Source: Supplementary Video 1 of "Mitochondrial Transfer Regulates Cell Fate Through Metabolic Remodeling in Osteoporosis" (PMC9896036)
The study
The authors coculture mouse macrophages with MSCs from mouse bone marrow, and also use mouse models of bone loss, to ask how macrophages communicate with MSCs and whether mitochondria are involved.

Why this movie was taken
It is part of the basic description of the coculture. The two cell types were labelled separately before being put together: MSC mitochondria with MitoTracker Green (green), macrophage mitochondria with MitoTracker Deep Red (shown red). Nuclei are stained with Hoechst 33342 (blue). No drug or inflammatory treatment is mentioned for this movie. The text does not say whether these macrophages are primary bone marrow-derived cells or the RAW 264.7 line. Single panel, live confocal imaging (LSM800), 150 frames. The printed clock (h:min:s) runs from 0:00:00 to 2:30:30, so about 1 min per frame if evenly spaced. The methods say filming was within the first 3 h of coculture. Scale bar 15 µm.

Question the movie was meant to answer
Does the mitochondrial labelling in either cell type change during the first hours of coculture, and if so, when and where?

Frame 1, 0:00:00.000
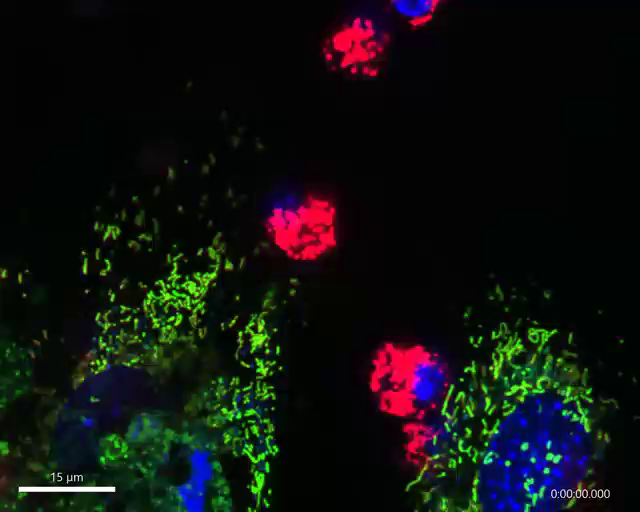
Two cell types that meet in bone marrow share this dish. The MSCs are large, flat stromal cells that can become bone-forming cells. Their mitochondria, loaded with MitoTracker Green, spread as separate rods and short threads from around the nucleus into thin peripheral cytoplasm. The macrophages are much smaller, about 10 µm across and still rounded, as expected of cells that have only recently settled; their Deep Red-labelled mitochondria are packed beside an off-centre nucleus.

Mitochondria normally move along microtubules, fuse and divide within their own cell. In other systems, cells also pass them to neighbours through nanotubes, vesicles or contact sites. The separate labels test whether either population's signal turns up in the other cell type. Dye alone can also leak and restain mitochondria, and Deep Red loading depends partly on membrane potential, so a label change would not by itself prove organelle transfer.

At the start the two labels are largely separate. One macrophage already lies against the right-hand MSC, with a lobe of Deep Red-labelled mitochondria beside the MSC's own; whether the membranes touch cannot be seen. Some MSC mitochondria already look mixed in signal, particularly near the cell edges, perhaps from early dye uptake or channel bleed-through, so the baseline is not perfectly clean.

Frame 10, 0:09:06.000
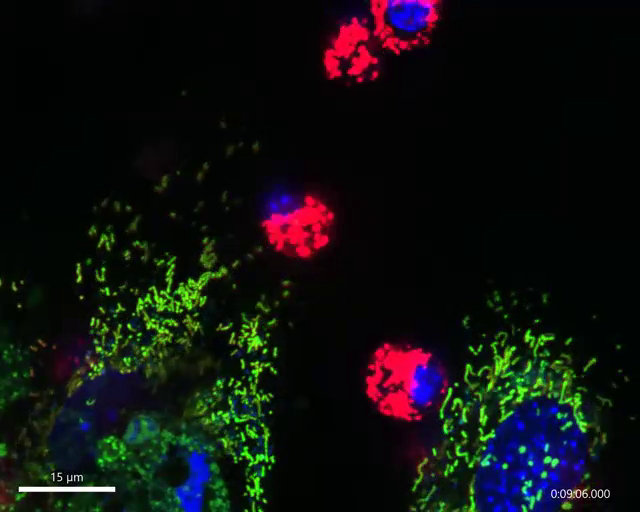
The macrophages are repositioning, but neither cell type has clearly gained the other's mitochondrial label. Within about 3 min, the Deep Red-labelled lobe beside the right-hand MSC loses its sharp outline and leaves only a faint haze. That blurring fits mitochondria moving out of the focal plane, as the macrophage withdraws or lifts a protrusion. The lobe could also belong to another macrophage lying above or below, so the first note was too firm in assigning it to this one. No matching set of brightly Deep Red-labelled mitochondria appears inside the MSC, so the loss is not evidence of transfer.

At the top, one macrophage moves further into view and comes to lie against its neighbour. The macrophages stay rounded, and the central one's mitochondria now look more like separate round clumps, perhaps from rearrangement or a small focus change. MSC mitochondria shift and bend locally but remain rods and threads, with no obvious collapse or widespread fragmentation. Their mixed-signal population at the edges looks much as it did at the start.

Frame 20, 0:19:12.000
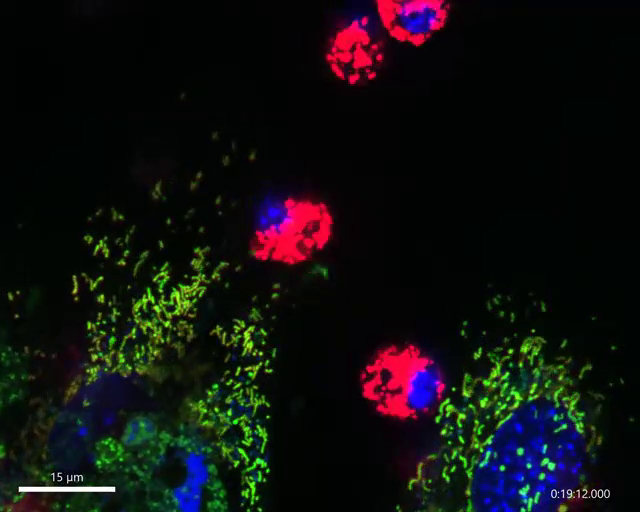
The left MSC's existing mitochondria are becoming more mixed in label: many rods that were mainly MitoTracker Green at 9 min now also carry Deep Red signal, while keeping their shape and arrangement. The shift is modest and spread across the network, including mitochondria far from any visible macrophage. That pattern fits leaked Deep Red restaining MSC mitochondria, or Green fading to expose a signal already present, better than macrophage organelles arriving one by one.

The central macrophage changes from round to slightly elongated, and its mitochondria extend toward this MSC, probably as it begins to spread. Just outside its Deep Red-labelled mass, a faint, shifting Green haze sharpens into a small patch by 19 min. It could be an MSC protrusion or a released vesicle, but uptake is not shown.

The macrophage beside the right MSC stays put. The upper pair loosens slightly, after one macrophage briefly broadens and rounds up again.

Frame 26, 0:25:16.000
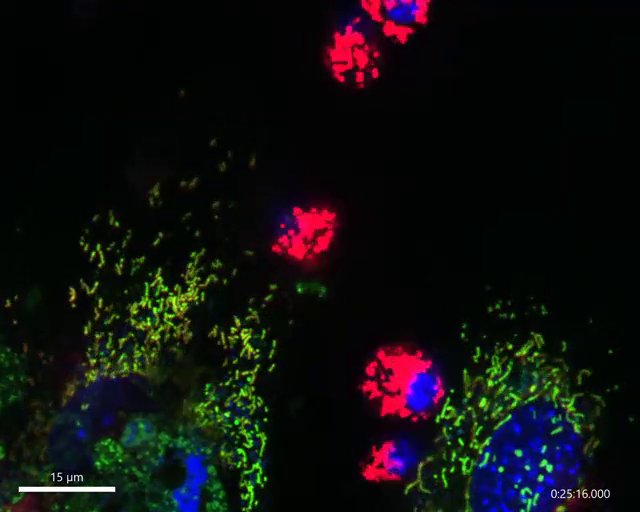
A second macrophage emerges beside the right MSC, below the one already there. A deep haze at 19 min becomes a small Deep Red-labelled spot by about 21 to 22 min, then grows steadily into a mitochondrial cluster with its own nucleus. That nucleus shows this is a whole cell entering the focal plane, not mitochondria delivered to the MSC. It probably also explains the lobe that blurred here before 9 min.

The central macrophage shifts slightly away from the left MSC, and its mitochondrial profile shrinks as its nucleus fades. It is probably rounding up, or lifting partly out of focus, which weakens the earlier suggestion that it was spreading. The Green patch becomes a bar about 5 µm long with brighter ends, and a gap opens between it and the macrophage, so uptake is not happening here. Its origin remains unclear.

Mixed label persists across both MSC networks, with mitochondria still rods and threads and no local arrival of macrophage organelles.

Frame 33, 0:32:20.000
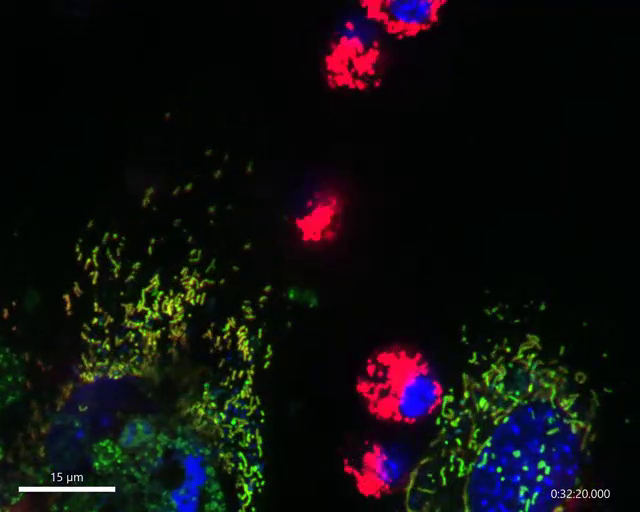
The left MSC appears to be drawing its thin margin inward. Its outer mitochondria shift about 1 to 2 µm toward the cell body, and the most distant visible one about 4 µm, while the nuclear region stays put. This could be a slight edge retraction or inward transport along microtubules. The Green bar tilts and moves in the same direction, so it may be tethered to this MSC, though no connection is visible. It remains separate from the macrophage.

The central macrophage's mitochondrial profile shrinks mainly between about 26 and 28 min, then stays compact with a haze around it. That fits the cell lifting or tilting out of focus better than loss of mitochondria, since no labelled cluster appears elsewhere.

The two MSCs change label for different reasons. In the left one Deep Red itself brightens while Green dims. In the right one Deep Red hardly changes and Green drops by about a tenth, so its rods look more mixed mainly because Green is fading. A curved mitochondrion near the right MSC's far edge now looks like a ring; such rings can accompany mitochondrial stress, including light exposure, but one is weak evidence. The lower macrophage shifts slightly away.

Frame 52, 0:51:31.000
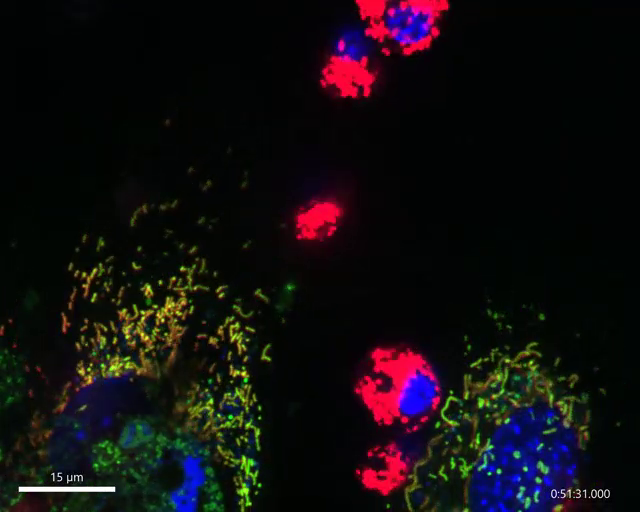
The left MSC's mitochondria are now gaining Deep Red, not just losing Green. Above the nucleus Deep Red brightens by about a quarter while Green falls only slightly, so Green fading cannot account for the shift. The share rises most there and along the flank away from the macrophages, while much of the flank facing them stays mainly MitoTracker Green. That is opposite to what local transfer from these macrophages would predict; soluble dye being taken up by polarized mitochondria remains likelier, though cells outside the field could contribute.

The right MSC's Deep Red begins to rise only from about 40 min, so it starts later. Many of its mitochondria remain as curved threads, some apparently longer, and the earlier ring is no longer distinct, weakening the suggestion of stress. Its far margin draws in by roughly 1 µm.

The Green bar turns steeply by about 38 min, then becomes a bright spot with a faint tail, about 2 µm nearer the left MSC. This strengthens the case for a tether or retracting protrusion, and argues against macrophage uptake.

The macrophages remain rounded. The central one's profile fluctuates without lasting change, while the lower one shifts toward the right MSC and its nucleus fades after 45 min, probably as the cell tilts. None clearly gains Green label.

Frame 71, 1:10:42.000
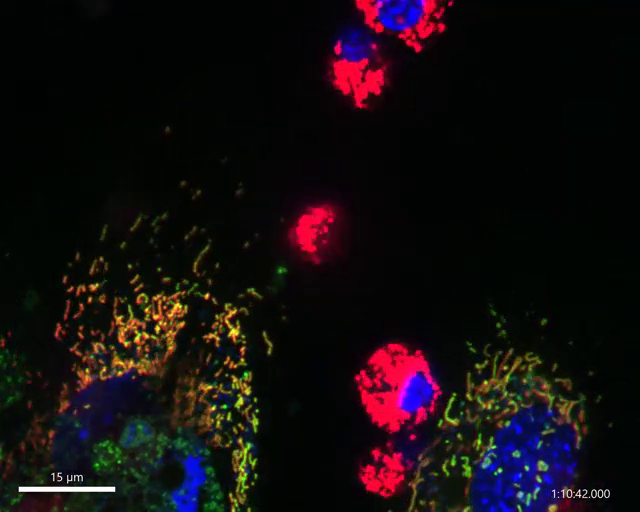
The left MSC's mitochondria keep gaining Deep Red, and the flank facing the macrophages is now joining in. By about 1:07 its upper part carries clearly more Deep Red, while many mitochondria lower down remain mainly MitoTracker Green. In that lower flank Deep Red brightens by about two fifths with Green hardly changed, so this is uptake of label rather than Green fading. Existing rods and threads carry it and no macrophage cluster arrives, which fits leaked dye, though small deliveries followed by fusion could look the same. A few mitochondria above the nucleus look curled or ring-like, which could reflect mild stress or just bending. The right MSC changes the same way from a lower level, its Deep Red up by about a fifth, and its mitochondrial field pulls in about 1 µm from the top and far side.

The central macrophage's mitochondria reorganize into a crescent, elongated toward the left MSC, probably as the cell turns or extends. The Green spot drifts about 3 µm outward, toward this macrophage, so the gap narrows. That reversal weakens my retracting-protrusion reading; a flexible protrusion or loose vesicle remains possible, and uptake is still not seen.

In the upper pair, the lower macrophage's mitochondria extend away from its nucleus. No macrophage clearly gains Green label.

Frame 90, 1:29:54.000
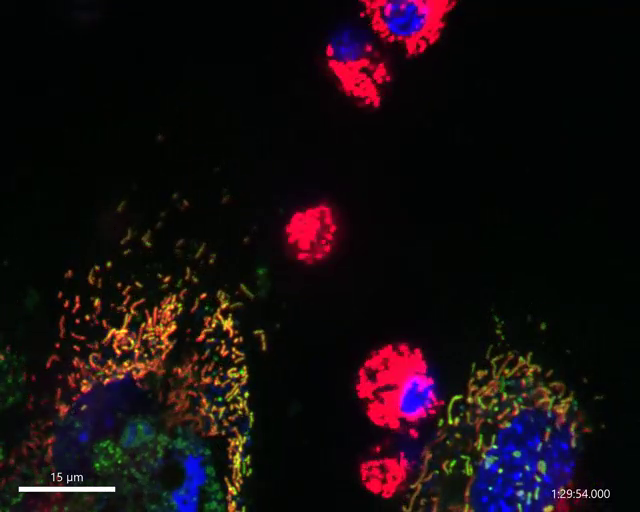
The left MSC's remaining mainly MitoTracker Green mitochondria are now becoming mixed too. The lower flank facing the macrophages was the last part to lag; its rods gain a larger share of Deep Red signal by 1:30, although scattered Green-dominant ones persist. Here Deep Red brightens by about a tenth while Green falls by about a sixth, so uptake and fading both contribute. The change rides on existing rods and no macrophage cluster arrives, so leaked dye with some Green loss remains the simpler explanation. The right MSC, still more Green than the left, gains Deep Red by a similar proportion.

Above the left MSC's nucleus, several mitochondria now lie straighter and parallel, pointing toward the cell edge, probably along microtubules. One ring-like form remains, but there is no spreading fragmentation, so evidence for stress stays weak.

The Green spot dims and drifts about 3 µm back toward this MSC, as nearby outer mitochondria shift inward about 1 µm. Shared direction again favours a flexible tether over macrophage uptake.

The central macrophage's crescent did not last; its profile widens, narrows and rounds again, fitting turning or focus shifts. In the upper pair, the lower macrophage's mitochondria stretch further from its nucleus. No macrophage clearly gains Green label.

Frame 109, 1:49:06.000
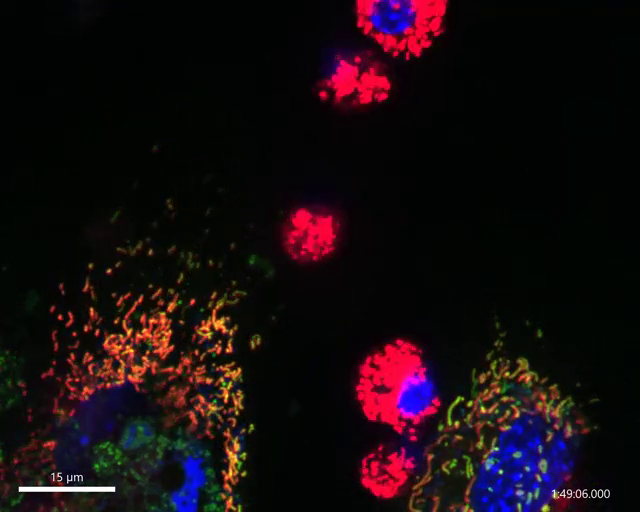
The left MSC's network is now mixed in label almost throughout. Above the nucleus Deep Red dominates, while Green-rich mitochondria persist along the macrophage-facing flank even as its Deep Red brightens by about a fifth. The right MSC follows, with no simple relation to contact: the curved rod beside the upper macrophage stays Green-rich and barely changes, while the long strand along the margin nearest the lower macrophage is among its most mixed. Proximity therefore does not predict the change, and no macrophage cluster arrives, favouring dye taken up across the network over local organelle transfer.

The left MSC's straight, parallel mitochondria give way to shorter, more tangled profiles, so that alignment was temporary. Its outer mitochondria shift inward by about 1 to 2 µm, probably through slight margin retraction or transport; modest fission is possible. The Green patch instead moves about 2 µm outward and broadens, weakening the tether reading again.

In the upper pair, the lower macrophage's stretched mitochondria gather into a compact cluster as its nucleus fades, then spread sideways as the nucleus faintly returns, fitting a cell that turns or tilts. The central macrophage's mitochondria become hazier, then partly sharpen, probably through a focus change. No macrophage clearly gains Green label.

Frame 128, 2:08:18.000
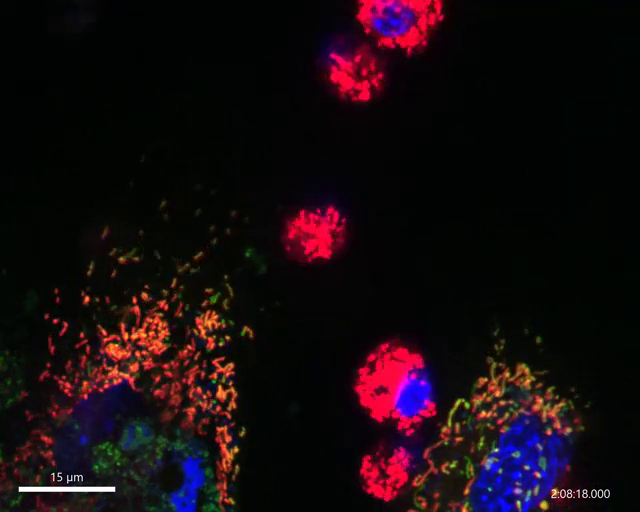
The left MSC's macrophage-facing flank has now largely caught up with the rest of its network. Its rods change gradually from Green-rich to mostly Deep Red-weighted by about 2:05, so the regional lag was a delay, not a lasting difference. This last step comes mainly from Green, which falls by more than a quarter while Deep Red brightens only slightly. In the right MSC the balance is reversed: Deep Red brightens by about a sixth. Its margin strand nearest the lower macrophage is already Deep Red-weighted, while the curved rod beside the upper macrophage keeps much of its Green. No macrophage cluster arrives, so dye uptake combined with Green fading fits both cells.

The left flank also draws inward by about 1 µm, and its mitochondria become shorter, more separate rods from about 1:59. Modest fission could explain this, as could tilting out of the focal plane. A hairpin-shaped mitochondrion just outside the flank moves about 2 µm with it and opens into a chevron. The right MSC pulls in about 1 µm from its top and far side, and its nuclear profile keeps narrowing.

The central macrophage's mitochondria blur, then resolve into radiating short rods, probably as focus changes. The Green patch stays near its place, separate from this cell, and no macrophage clearly gains Green label.

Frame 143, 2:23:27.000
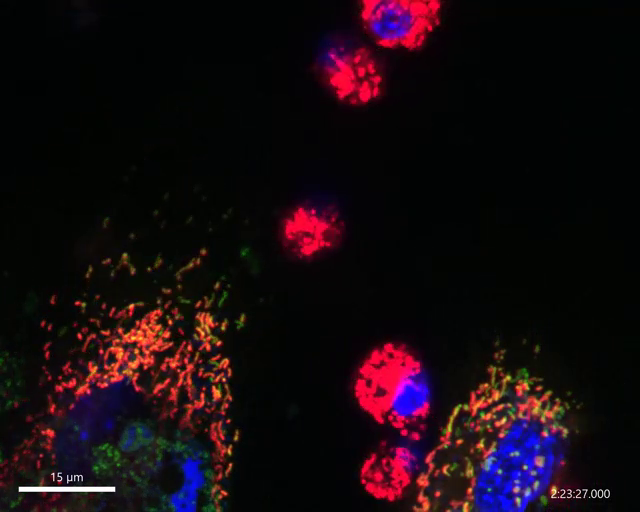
The right MSC keeps gaining Deep Red, brightening by about a fifth while Green stays level, so fading does not explain this step. The long strand along its margin nearest the lower macrophage shifts fastest, between about 2:12 and 2:23, as it breaks up into beads. The curved rod beside the upper macrophage changes only slowly and remains one of the Greenest. Below that macrophage's nucleus, a short chain of Deep Red-bright mitochondria reaches into the space between the two macrophages from about 2:15, but it stays about 4 µm short of the MSC's visible mitochondria and none crosses. Leaked dye still fits best, though delivery out of this plane cannot be ruled out. The cell also pulls in by more than 1 µm from its top and far side.

The left MSC remains strongly mixed. Between its nucleus and macrophage-facing flank, hazy profiles resolve by about 2:18 into distinct rods, many slanting toward the cell edge. That weakens my fission suggestion and favours a focus change or realignment, probably along microtubules. The chevron-shaped mitochondrion outside the flank folds into a small branched form.

Mitochondria in several macrophages look more like rounded clumps, which could mean rearrangement, mild fragmentation or a focus shift. The Green patch stays separate, and no macrophage clearly gains Green label.

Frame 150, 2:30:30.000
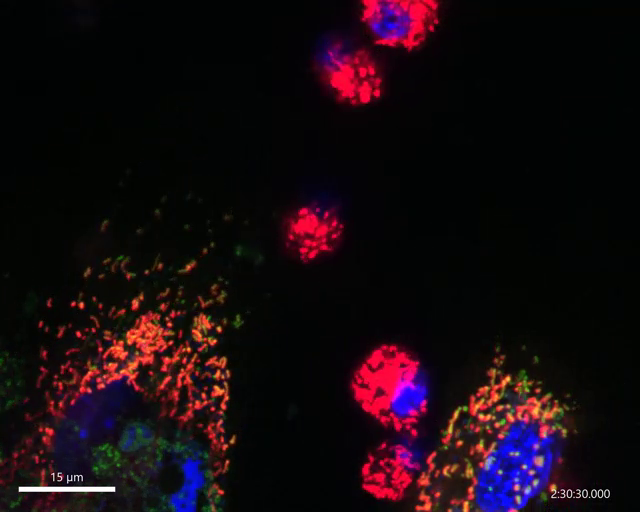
The left MSC's outer mitochondria become more broken up in the last few minutes. An inverted-V-shaped one in the thin cytoplasm above the nucleus comes apart into curved pieces by about 2:27 to 2:30, and the long slanting one beside it turns from a continuous rod into a row of beads along the same line. Fission or light stress is possible, but so is bending out of the focal plane. In fibroblasts, confocal excitation of red mitochondrial dyes can itself bead mitochondria [PMC11853634]. Dim threads at the tip of the macrophage-facing flank vary in hue from frame to frame, so their label cannot be read reliably.

The right MSC is still gaining Deep Red, up by more than a tenth in 7 min, with Green almost level, while its top margin draws in by about another 1 µm. The macrophages stay rounded and strongly Deep Red-labelled, too bright on this display for a small loss to show. The central one's mitochondria resolve into more distinct clumps, and the Green patch fades without entering it.

Over the movie, the label change is visible in the MSCs only. Small transfers followed by fusion could spread Deep Red through existing mitochondria, as could dye passing between the cells without organelles. This movie cannot separate the two, but Green fading alone cannot produce the rise in Deep Red.

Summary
MSCs and macrophages entered the coculture with separately labelled mitochondria, and over 2.5 h only the MSC label changed visibly. For the first 10 min it is steady. In the left MSC Deep Red then rises above the nucleus, where it passes Green at about 0:50, and the macrophage-facing flank largely catches up by about 2:05. The right MSC, though closest to macrophages, lags: until about 0:40 its Green fades with no gain in Deep Red, which then climbs steadily to the end.

Existing mitochondria carry the change, without visible arrival of macrophage clusters. The macrophages stay rounded, shift, tilt and rearrange their mitochondria; one next to the right MSC enters focus by 0:25. None clearly gains Green.

Deep Red in MSC mitochondria brightens roughly 2.5- to 3-fold while Green falls to less than half, so fading alone is insufficient. Leaked Deep Red accumulating in polarized MSC mitochondria would produce this gradual spread; small transfers followed by fusion could too. In other cocultures MitoTracker, including Deep Red, reached recipient mitochondria without donor mitochondria [PMC13030966].

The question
Yes, the MSC labelling changes: Deep Red rises in mitochondria that began mainly Green. The left MSC changes from about 0:10 to 0:20, first above the nucleus and away from the visible macrophages. The right gains Deep Red from about 0:40 and is strongly mixed by 2:30. Proximity does not predict the order: next to the macrophages, one curved rod stays among the Greenest while a nearby margin strand is among the most mixed. Macrophage labelling does not visibly change, but their Deep Red is near display saturation, so a small loss would be hidden.

The movie answers when and where the label changes for these two MSCs, but answers only partly what that means. No organelle is seen crossing, the baseline already contained some mixed signal, and there is no dye-leak control, so mitochondrial transfer is neither shown nor excluded.

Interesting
First, both MSCs reposition their mitochondria. After allowing for about 1 µm of common drift, the left MSC's macrophage-facing mitochondria move about 5 µm away from the macrophages, and its far side appears to shift the same way, so this is displacement more than symmetric contraction. The right MSC's field pulls in about 6 to 8 µm from its top and far side, and its nuclear profile narrows from about 16 to 12 µm. Edge retraction, light stress or a change in focal plane could explain this. I am fairly sure of the shifts, not their cause. A membrane marker, z-stacks, and MSCs imaged alone or under less light would test it.

Second, late in the movie some threads become beaded, including the right MSC's margin strand between about 2:12 and 2:30. Mitochondrial length in the dense networks does not clearly fall, so general fission is unproven; confidence is low. Volumetric imaging with a Drp1 inhibitor, plus a low-light control, would help.

Third, granular Green signal near the left MSC's nucleus dims but gains little Deep Red while nearby rods convert. It could be lysosomes, autofluorescence, depolarized mitochondria, or part of an overlapping cell, since a second, brighter Hoechst-stained body lies beside it. I am fairly sure of the difference, unsure of its identity. Unstained controls, LysoTracker, and TMRM with an uncoupler would distinguish these.

